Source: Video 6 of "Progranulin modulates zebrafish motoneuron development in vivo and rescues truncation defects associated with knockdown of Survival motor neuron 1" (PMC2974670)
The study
The authors lower or raise the level of the secreted growth factor progranulin in zebrafish embryos and examine spinal motoneurons and swimming behaviour. Morpholino oligonucleotides (MO) block translation of zebrafish progranulin-A (zfPGRN-A); injected mRNA supplies zebrafish or human progranulin (hPGRN). Injections are made at the 1- to 2-cell stage.

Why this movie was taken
It belongs to a set of touch response and avoidance swimming tests comparing wild-type, MO-injected, MO plus mRNA and mRNA-only embryos. These embryos received zfPGRN-A MO together with hPGRN mRNA (printed label: zfPGRN_A-MO+hPGRN) and are filmed at about 48 h post fertilisation. Methods give doses of 10 ng MO and 100 pg mRNA; the paper is inconsistent about which of its two zfPGRN-A MOs was used here. Single greyscale view of several whole embryos, with no fluorescent marker. Frame interval, playback speed and scale are not stated; about half of the frames are duplicates.

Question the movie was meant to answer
How do embryos given both zfPGRN-A MO and hPGRN mRNA respond to touch, and do they swim away?

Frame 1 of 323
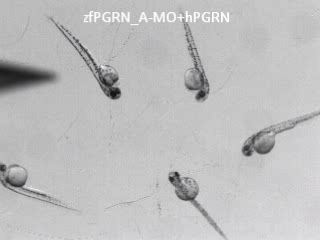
These five embryos, about two days old, carry the circuit that turns touch into escape. In zebrafish generally, Rohon-Beard neurons sense touch on the trunk and tail, and trigeminal neurons sense it on the head. They excite hindbrain reticulospinal cells, including the Mauthner cell, and spinal interneurons, which drive motoneurons on one side while inhibiting the other. Motor axons then contract the segmented trunk muscle, producing a fast bend followed by alternating tail beats that carry the animal away. By 48 h a healthy embryo mostly rests until touched, then swims off.

Here the morpholino should block translation of the embryo's own progranulin-A, while the injected human mRNA, which presumably lacks the morpholino's target sequence, supplies the human protein. The touch tests whether that leaves a motor output strong enough for swimming; a failure could lie in sensory neurons, motor axons, synapses or muscle.

The embryos have pigmented eyes, large yolks and extended trunks and tails, with melanophores lining several of them, so gross body formation has gone well. None holds an escape bend, and the blurred probe is still clear of them, consistent with rest before stimulation. One frame cannot show whether the circuit works.

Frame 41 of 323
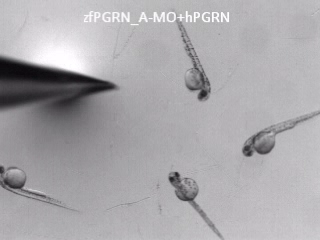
The touched embryo escapes: its sensory neurons, hindbrain and spinal circuits and trunk muscle together produce enough thrust to carry it out of sight. It stays straight and still as the probe nears and then overlaps the region just behind its eye through many images, so the approach alone does not trigger it. Contact there would probably excite trigeminal or anterior Rohon-Beard endings, but the overlap does not show exactly when the probe pressed on the skin, so latency cannot be judged.

The start is caught only as blur. From one image to the next the straight body becomes a smear, with the yolk almost its own width back toward where the trunk had lain; then only a fainter smear beside the probe shaft remains, and then nothing. So abrupt a loss of the resting posture fits a strong trunk bend followed by swimming, although the side of the bend and the tail beats cannot be resolved. A push is unlikely, because the yolk moves against the probe's advance. The other four embryos keep their postures, with slight shifts probably from disturbed water. This embryo, given morpholino plus human mRNA, therefore has working motor output; crediting the human progranulin requires the morpholino-only comparison.

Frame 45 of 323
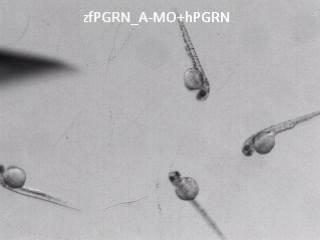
The four remaining embryos stay at rest while the probe is withdrawn, so their spinal swimming circuits are not being driven. Each keeps its body posture, and the slight shifts come without any bend of the trunk or tail, which fits passive drift in stirred water rather than muscle contraction. Neither the neighbour's escape nor the retreating probe sets them off. In zebrafish generally, escape at this age depends mainly on direct skin contact, because hearing and the lateral line probably contribute little until later. Their stillness is therefore expected of untouched embryos and is not evidence of a motor defect.

The embryo that escaped has not come back into view, so how far it swam and when it stopped cannot be judged. The count so far remains one embryo touched and one escape; the other four are still untested.

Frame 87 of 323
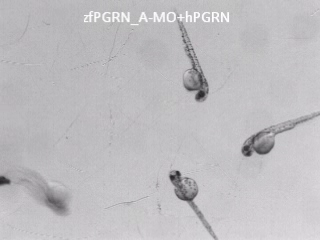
A second embryo is now escaping, and its movement shows the circuit producing a directed turn as well as thrust. This embryo, lowest on the probe's side, rested with its head at the edge of the field and its tail pointing inward. An earlier pass of what looks like the probe beside its yolk drew no response, but contact is not evident. Then, within about two distinct images, the yolk doubles, the blurred head swings round into view with the tail swept across the body's old line, and finally the head and yolk lead away with a curved trunk trailing behind. The probe tip appears where the head had been, so the touch was probably on the head, where trigeminal endings lie.

The body has turned through nearly 180 degrees, which a simple push would not readily do. This fits a strong one-sided trunk contraction, probably driven by reticulospinal cells including the Mauthner cell while the opposite side is inhibited. The bend is caught only as a blur, and single tail beats cannot be resolved.

The other three embryos hold their postures with only slight drift, so neither disturbed water nor a swimming neighbour sets them off. The count is now two likely touches and two responses.

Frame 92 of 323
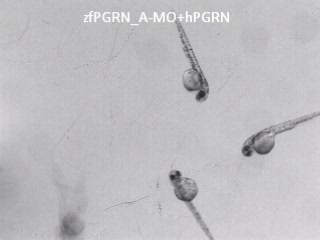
The second embryo's escape has passed from the initial turn into sustained swimming, so its spinal circuit is now probably generating rhythm rather than a single bend. Its yolk and head region keep moving away from the probe, its course curves further, and it is now reaching the edge of the field. It advances roughly one and a half yolk widths while the probe stays well behind it, so it is propelling itself rather than being pushed.

The trunk and tail, a single curve earlier, now smear into a faint fan with two edges on either side of the body axis. This fits a tail sweeping to both sides within one exposure, as expected if commissural inhibitory interneurons alternate left and right motoneuron firing. It strengthens the earlier inference of swimming, although blending of successive images could exaggerate the fan, and beat frequency cannot be measured.

The other three embryos remain at rest. This embryo's motor output thus supports continued propulsion, though progranulin's contribution still needs the morpholino-only comparison.

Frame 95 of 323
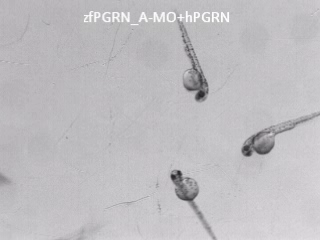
The second embryo keeps swimming until it is almost out of view, so its spinal circuit sustains output well past the first turn. Its head and yolk leave first. The trunk then sweeps obliquely while the tail end hooks back the opposite way, and finally only a faint smear of body or tail remains at the edge of the field. Opposite curvature along one body is what a bending wave travelling toward the tail would produce. It probably reflects motoneurons firing later in successively more posterior segments, together with left-right alternation. This supports swimming better than the earlier fan did, though motion blur and frame blending could distort the shape.

The probe tip stays far from the animal, so the continued movement is self-generated. Where it stops cannot be seen. The other three embryos remain at rest with essentially unchanged postures, untouched and therefore still uninformative about their motor function.

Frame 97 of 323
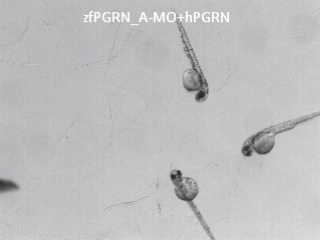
The second embryo has now swum almost wholly out of view, so its touch-triggered motor output lasted long enough to carry it from its resting place to and past the edge of the field. Only a very faint trace, probably its tail, still touches that edge. An animal this small coasts only briefly once its tail stops, because water drag is large relative to its momentum. Its exit therefore probably reflects continued tail beating rather than a glide after the first bend, although the last beats and the stopping point lie outside the view.

The other three embryos keep their postures with no trunk bend, so their spinal circuits remain undriven. The probe tip has become darker and sharper but is still well away from all of them. It may be coming back for another touch, but no new stimulus has been delivered. The count stays at two likely touches and two escapes.

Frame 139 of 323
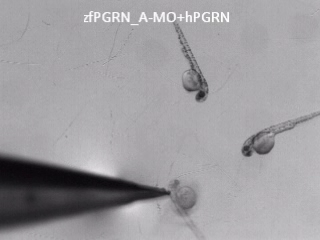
The third embryo has been pressed on the head and is now turning, so touch has reached its motoneurons. It began upright, with its back and both eyes facing the viewer. The probe tip covers its head, and the yolk and trunk then slide tailward by less than a yolk's width while the body rolls onto its side and the trunk comes to lie beside the yolk. This small, slow shift keeps pace with the probe, so it is a passive push. It makes contact firmer here than in the earlier touches, and probably deforms trigeminal endings in the skin.

No bend appears while the probe rests on the head, so the embryo did not leave at first overlap. The tip then shifts to just behind the head, the head blurs, and the body suddenly shows two positions at once: the resting trunk and a fainter trunk and tail swung toward the probe's side. The tip is nearly still and drawing back slightly, so this fits a strong one-sided trunk contraction. Response latency cannot be measured, because the moment of effective contact is unclear.

The two untouched embryos remain at rest. The count is three touches and three responses, two of them escapes so far.

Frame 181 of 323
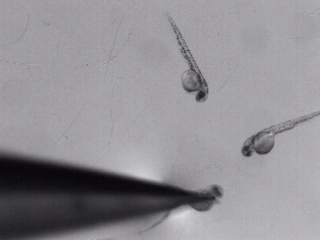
The third embryo turned through roughly 75 degrees and then stopped, so its touch circuit produced a reorienting bend without the sustained propulsion seen in the first two. Its head swung from facing the probe's side to facing away and its yolk moved about its own width, while the tip stayed almost still with a clear gap. The turn is therefore its own contraction and not a push. It also brought the animal from its side back to upright, with both eyes showing. It then rested straight through several images while the probe drew back.

The probe returns and overlaps the trunk and yolk, probably pressing where Rohon-Beard endings lie. The head then blurs and the trunk axis rotates and curves, but the yolk shifts less than its own width and about as far as the tip advances. That could be weak muscle contraction or passive shoving by the probe. A second head blur follows with the tail still trailing beneath the shaft. Weak rhythm generation, habituation or pinning could each explain why it stays, and uneven delivery of morpholino or mRNA could make siblings differ.

The other two embryos remain at rest, untouched. The count is three embryos touched, two escapes and one turn without escape so far.

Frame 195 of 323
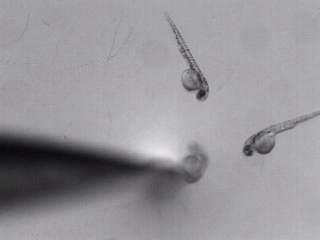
The third embryo now contracts its trunk strongly and moves under its own power, although it has not yet escaped. While the probe tip stays in place over its trunk and yolk, the tail, which had trailed back beneath the probe, fades and a curved tail appears on the opposite side. The head swings across the shaft in the other direction, and the tail then smears into two positions. The head and yolk next slip out from beneath the probe, travelling about one and a half yolk widths before the tip lifts.

A probe that does not move can neither push nor drag the animal that far, so trunk muscle bending the body is the better explanation, probably after Rohon-Beard input excites spinal and hindbrain circuits. Pivoting or squeezing out from under the tip could add to it. Only in the last image does the probe lift and shift, and there some dragging is possible.

The embryo is still beside the tip, and its earlier stillness under the probe now looks more like pinning or delayed drive than an absent motor response. The two untouched embryos stay at rest. The count remains three touched and two escapes.

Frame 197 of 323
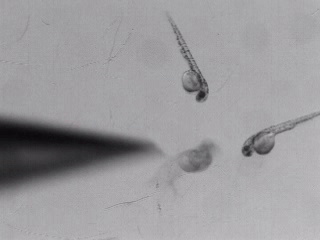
The third embryo keeps moving after the probe has let go, so its spinal circuit is probably generating rhythm. The probe has withdrawn and left a clear gap, yet the head still blurs and swings further away from the tip, and the trunk and tail trail back as a faint smear with two branches. A tail caught on both sides of its beat would look like this, as in the second embryo, although blended images or a recoil as the probe lifts could mimic it.

Dragging and pinning explain this movement poorly. The yolk has advanced by less than half its width, however, so tail movement is clearer here than propulsion. The bout that began as the animal freed itself from the tip is probably continuing into a swim, with drive to the motoneurons outlasting the stimulus.

The two untouched embryos stay at rest. The count is still three touched and two completed escapes, with a third probably under way.

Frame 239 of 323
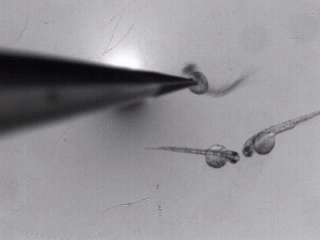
The fourth embryo is now responding vigorously to touch, while the third has stopped after a short swim. Once free of the probe, the third swept its tail, turned and advanced a little more than a yolk's width before resting straight, its head almost against its neighbour's. Its circuit thus produced brief, weakly propulsive swimming, either from low motor drive or because the neighbour blocked its path.

The fourth embryo stayed still while the probe reached its yolk and then overlapped its trunk near the head. It then bent abruptly, and in the next images its tail smears into two positions, as expected of a tail thrashing from side to side, while the yolk stays close to the tip. By the end its head has swung from facing the other embryos to facing away, nearly a half turn, and its tail trails in a blurred S. The probe barely moved until then, so strong trunk contraction, probably followed by a travelling bending wave, explains this better than pushing, though pivoting on the tip may help. Its yolk remains at the tip, so escape is not yet shown.

The fifth embryo stays at rest, despite its neighbour's close arrival.

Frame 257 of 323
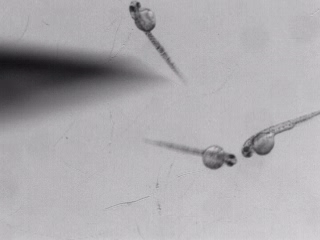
The fourth embryo has completed a short escape: its circuit turned the initial bend into a brief swimming burst and then switched off. It comes free of the tip, and its blurred head and yolk advance in steps while the tail smears into a fan, probably from left-right beating. The probe moves partly the same way, but a gap separates them and the embryo outruns it, so pushing explains little. It moves a little less than a body length, then rests with the tail straightening and its head near the edge of the field.

With no visible barrier ahead, the stop probably reflects fading excitatory drive to motoneurons, though fatigue or normal variation could contribute. Its motor output is clearly stronger than the third embryo's, but it stays in view, unlike the first two.

The third embryo's trunk and tail now blur without net travel; a small contraction, roll or water disturbance could explain this. The fifth remains at rest. The count is four touched: two left the field, one swam briefly, one moved weakly.

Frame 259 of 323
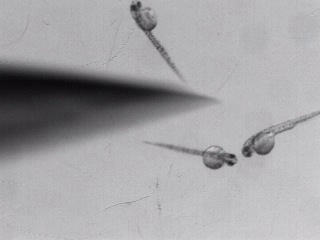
No embryo responds in this brief interval, so the spinal swimming circuits are probably quiet between stimuli. The fourth embryo stays where its short swim ended, its trunk and tail now almost straight and its yolk barely shifted. This supports the reading that its swimming drive has switched off. The probe sweeps close to its tail tip without provoking another bend, but contact is not evident, so this does not show that Rohon-Beard endings failed to respond.

The third embryo's trunk and tail are sharp again and lie almost exactly where they were. Its earlier blur therefore reflects at most a small, transient twitch, roll or disturbance by the water, not renewed swimming, and it adds little evidence of motor output.

The fifth embryo keeps its posture as the probe advances toward it but remains clear of its body. It is still untested, and its stillness says nothing about whether human progranulin supports its motor function.

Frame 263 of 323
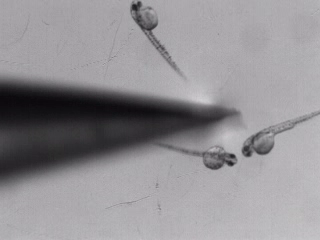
The embryos' swimming circuits stay quiet while the probe apparently enters the water above them, so this disturbance alone does not drive escape. A bright halo and distorted outline appear around the tip, as expected from a meniscus. The fifth embryo, the next likely target, keeps its head, yolk and trunk in place as the tip closes in without reaching its skin. It is still untested.

The fourth embryo has probably rolled slightly about its long axis. Its trunk changes from a single band of pigment to two parallel edges and keeps that look through the interval, while its yolk stays almost in place and there is no bend or tail sweep. Water movement as the probe enters explains this better than muscle contraction, and because the look persists it is unlikely to be light bending at the surface. The shaft's blurred shadow covers the third embryo's tail end, but it probably lies above the animal and the yolk and head do not move, so this does not count as a touch.

The earlier pass near the fourth embryo's tail was probably also above the water, making its lack of response even less informative.

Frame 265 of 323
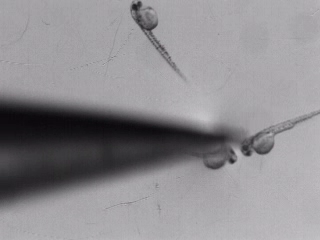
The embryos remain at rest as the probe closes on the fifth, so touch-evoked drive has not yet visibly reached its trunk muscle. The blurred tip now lies at the edge of its head, where trigeminal endings innervate the skin, but whether it presses on them is unclear. Its yolk and trunk stay in place. The head's outline shifts very slightly toward the probe, which the curved water surface around the tip could produce by bending light. With only one new view after the probe moved, this is too early to call a failure to respond.

The shaft and tip also cover much of the third embryo's trunk and part of its yolk. Its head looks narrower and distorted, but the visible yolk does not move, so refraction explains this better than a turn. Overlap alone does not establish a second touch. The fourth embryo still shows no renewed swimming, and the response count is unchanged.

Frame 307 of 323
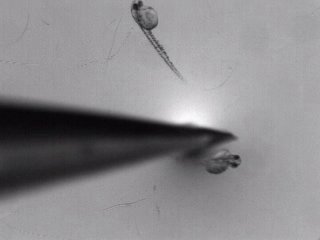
The fifth embryo escapes, turning away from the touch and swimming out of view, so its sensory, spinal and muscle stages work together. The tip first covers its head, where trigeminal endings lie, while the yolk shifts only slightly and the trunk stays straight. Then, within one image, the body blurs, and the tail appears both in its resting line and swung across it. In the next images the head and yolk lead away on a course about 120 degrees from the resting heading, and the trunk straightens behind them as the animal leaves. This fits a strong one-sided contraction followed by propulsion, and the almost stationary probe cannot have pushed it so far. The long overlap before departure may mean light or no contact, so it does not measure latency.

The third embryo's head and yolk show again below the shaft. It is still upright, with both eyes visible, and looks displaced by less than half a yolk's width beside the distorted water surface. The fourth stays at rest. All five have now been tested: three left the field, one swam briefly and one moved weakly. Most thus retain effective motor output, but rescue by human progranulin still requires the morpholino-only comparison.

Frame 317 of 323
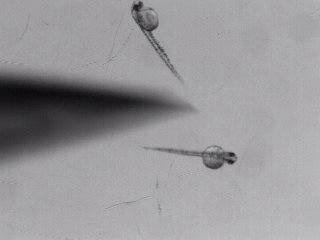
The two embryos still in view stay at rest as the probe withdraws, so neither restarts swimming and their spinal circuits are probably quiet. The third embryo's trunk and tail, partly hidden until now, emerge intact. They straighten gradually as the bright, distorted water surface around the tip disappears, without a tail sweep or forward travel. Light bending at that surface, or water relaxing as the tip lifts, explains this better than muscle contraction.

Its head still shows an eye on either side of the midline and its trunk runs over the yolk, so it rests upright as it did before the probe passed over it. Its yolk has returned to where it lay then, so its apparent shift was optical or a passive, reversible displacement. The fourth embryo holds its posture where its short swim ended.

No second touch on either animal is evident, so this stillness does not show a failed response. The outcome stands: all five moved after touch, but two stopped within view. That variation cannot be assigned to the morpholino or to incomplete rescue from this movie alone.

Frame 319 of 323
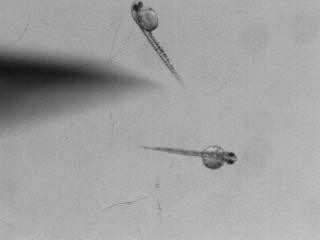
The two embryos remaining in view stay at rest as the probe lifts and withdraws, so their spinal swimming circuits give no sign of activity. Their heads and yolks hold position and both trunks and tails keep their shape; the tiny shift in the embryo showing both eyes involves no bend and is probably drift. With the tail fully exposed and the water surface no longer distorting it, its posture stays steady, which supports the earlier view that its apparent straightening was mostly optical or passive rather than muscle contraction.

The blurred tip passes close to the other embryo's tail without overlapping it and is probably above the water. No touch is evident, so the absence of a response says nothing about Rohon-Beard input. This quiet fits animals that swim when stimulated and then stop, and the outcome for all five is unchanged.

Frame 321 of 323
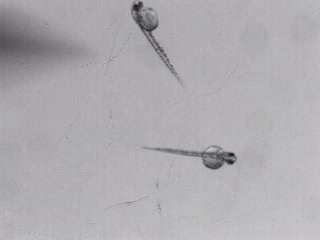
The two embryos still in view stay at rest as the probe retreats and fades further, so their spinal circuits show no sign of driving muscle. Heads, yolks, trunks and tails all keep their positions, without even the slight drift seen before. The third embryo stays back-up, the normal upright posture, with both eyes visible and the trunk over the yolk, so it has no need to right itself. The fourth rests with its yolk to one side of the trunk, as if partly on its side.

With the probe clear of both animals and no touch delivered, this stillness is the expected resting state between stimuli, and it says nothing about fatigue or a motor defect. The outcome is unchanged: all five moved after the probe reached them, three left the field and two stopped within it.

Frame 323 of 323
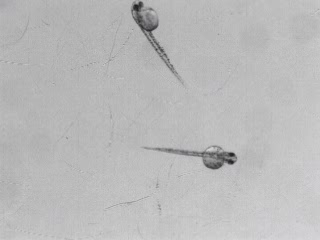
The two embryos still in view remain at rest now that the probe has left the field, so their swimming circuits show no visible output without a stimulus. Neither head, yolk, trunk nor tail has moved, and the third embryo still lies upright with both eyes showing. Their earlier movements therefore belong to the touches rather than to continuous spontaneous swimming, although this last interval is too brief to rule out occasional spontaneous bouts.

The movie ends with all five embryos, given morpholino plus human progranulin mRNA, having moved after the probe reached them: three left the field, one swam a short way and one moved weakly. The path from skin sensory neurons to trunk muscle thus works well enough for swimming in most of them, with variable strength. That is compatible with rescue by human progranulin, but only comparison with morpholino-only and wild-type embryos can show whether it occurred.

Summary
In zebrafish generally, Rohon-Beard and trigeminal neurons sense touch, hindbrain reticulospinal and spinal circuits convert it into a one-sided bend and alternating tail beats, and motoneurons drive the trunk muscle. Times are frame numbers because the interval is unstated. Five embryos start at rest (frame 1). The first leaves as a blur (35–37) and is gone by 39. The second reverses direction (83–87), swims with its tail apparently sweeping to both sides (92–95), and its last trace is gone by 101. The third is pressed on the head, turns about 75 degrees and stops (139–145). Touched again, it swings its tail and slips from beneath a stationary tip (185–193), then swims briefly and stops about a yolk's width further on (205). The fourth bends and thrashes (229–235), reverses (237), swims a little less than a body length and rests (253). The fifth stays put under the tip (267–293), then turns about 120 degrees and leaves (295–305). The two remaining embryos rest until the end (323). Untouched embryos stayed quiet throughout, so the swimming was touch-driven.

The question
All five embryos given zfPGRN-A MO plus hPGRN mRNA moved after touch. Three swam out of view, one swam a short way and stopped, and one turned and then swam only weakly. The exact moment and force of contact are often unclear, so latency and sensitivity cannot be scored. In the study's 48 hpf companion movies, all four wild-type embryos left the field, one of them only on its second touch. All five MO-only embryos moved when touched, but turned or swam briefly and stayed in view, and some had curved bodies. The MO plus hPGRN embryos, with straight trunks, fall between. This agrees with partial or variable rescue of swimming, not of touch sensing, since MO-only embryos also respond. With four or five animals per movie and slightly different fields, it is not a statistical test. Later work from the same laboratory reports that zfPGRN-A knockdown stalls caudal primary motor axons at the horizontal myoseptum and disorganises acetylcholine receptor clusters, and that hPGRN mRNA restores axon length (PMC5373598). Weak thrust from poorly innervated muscle is therefore a plausible cause, but this movie shows no axons.

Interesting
1. Swimming strength varied among siblings (97, 205, 253). Uneven MO or mRNA delivery could leave motor axons differently restored, but touch site, force and normal variation compete; one wild-type embryo also stopped within view after its first touch. The difference is fairly clear; its cause is a guess. Co-injecting a tracer, standardising touch, then imaging motor axons in each tested embryo would help.

2. The third embryo answered its first touch with a single turn and rest, and swam only after repeated contact (139–145, 185–205). Its drive may have been weak, habituated or held back by pinning, and its neighbour may have ended the swim. The sequence is clear; the cause is uncertain. High-speed filming with a brief water jet, plus motor nerve recording, would separate these.

3. The third embryo lay upright at first, with both eyes visible, was rolled onto its side by the probe (127–137), and was upright again after its turn (145). It stayed upright at the end, while the fourth rested partly on its side. Vestibular righting, twisting during the escape bend, or passive settling over a heavy yolk could each explain this; any link to progranulin is speculative. Rolling embryos with and without paralysis, and with the utricle disabled, would test it.

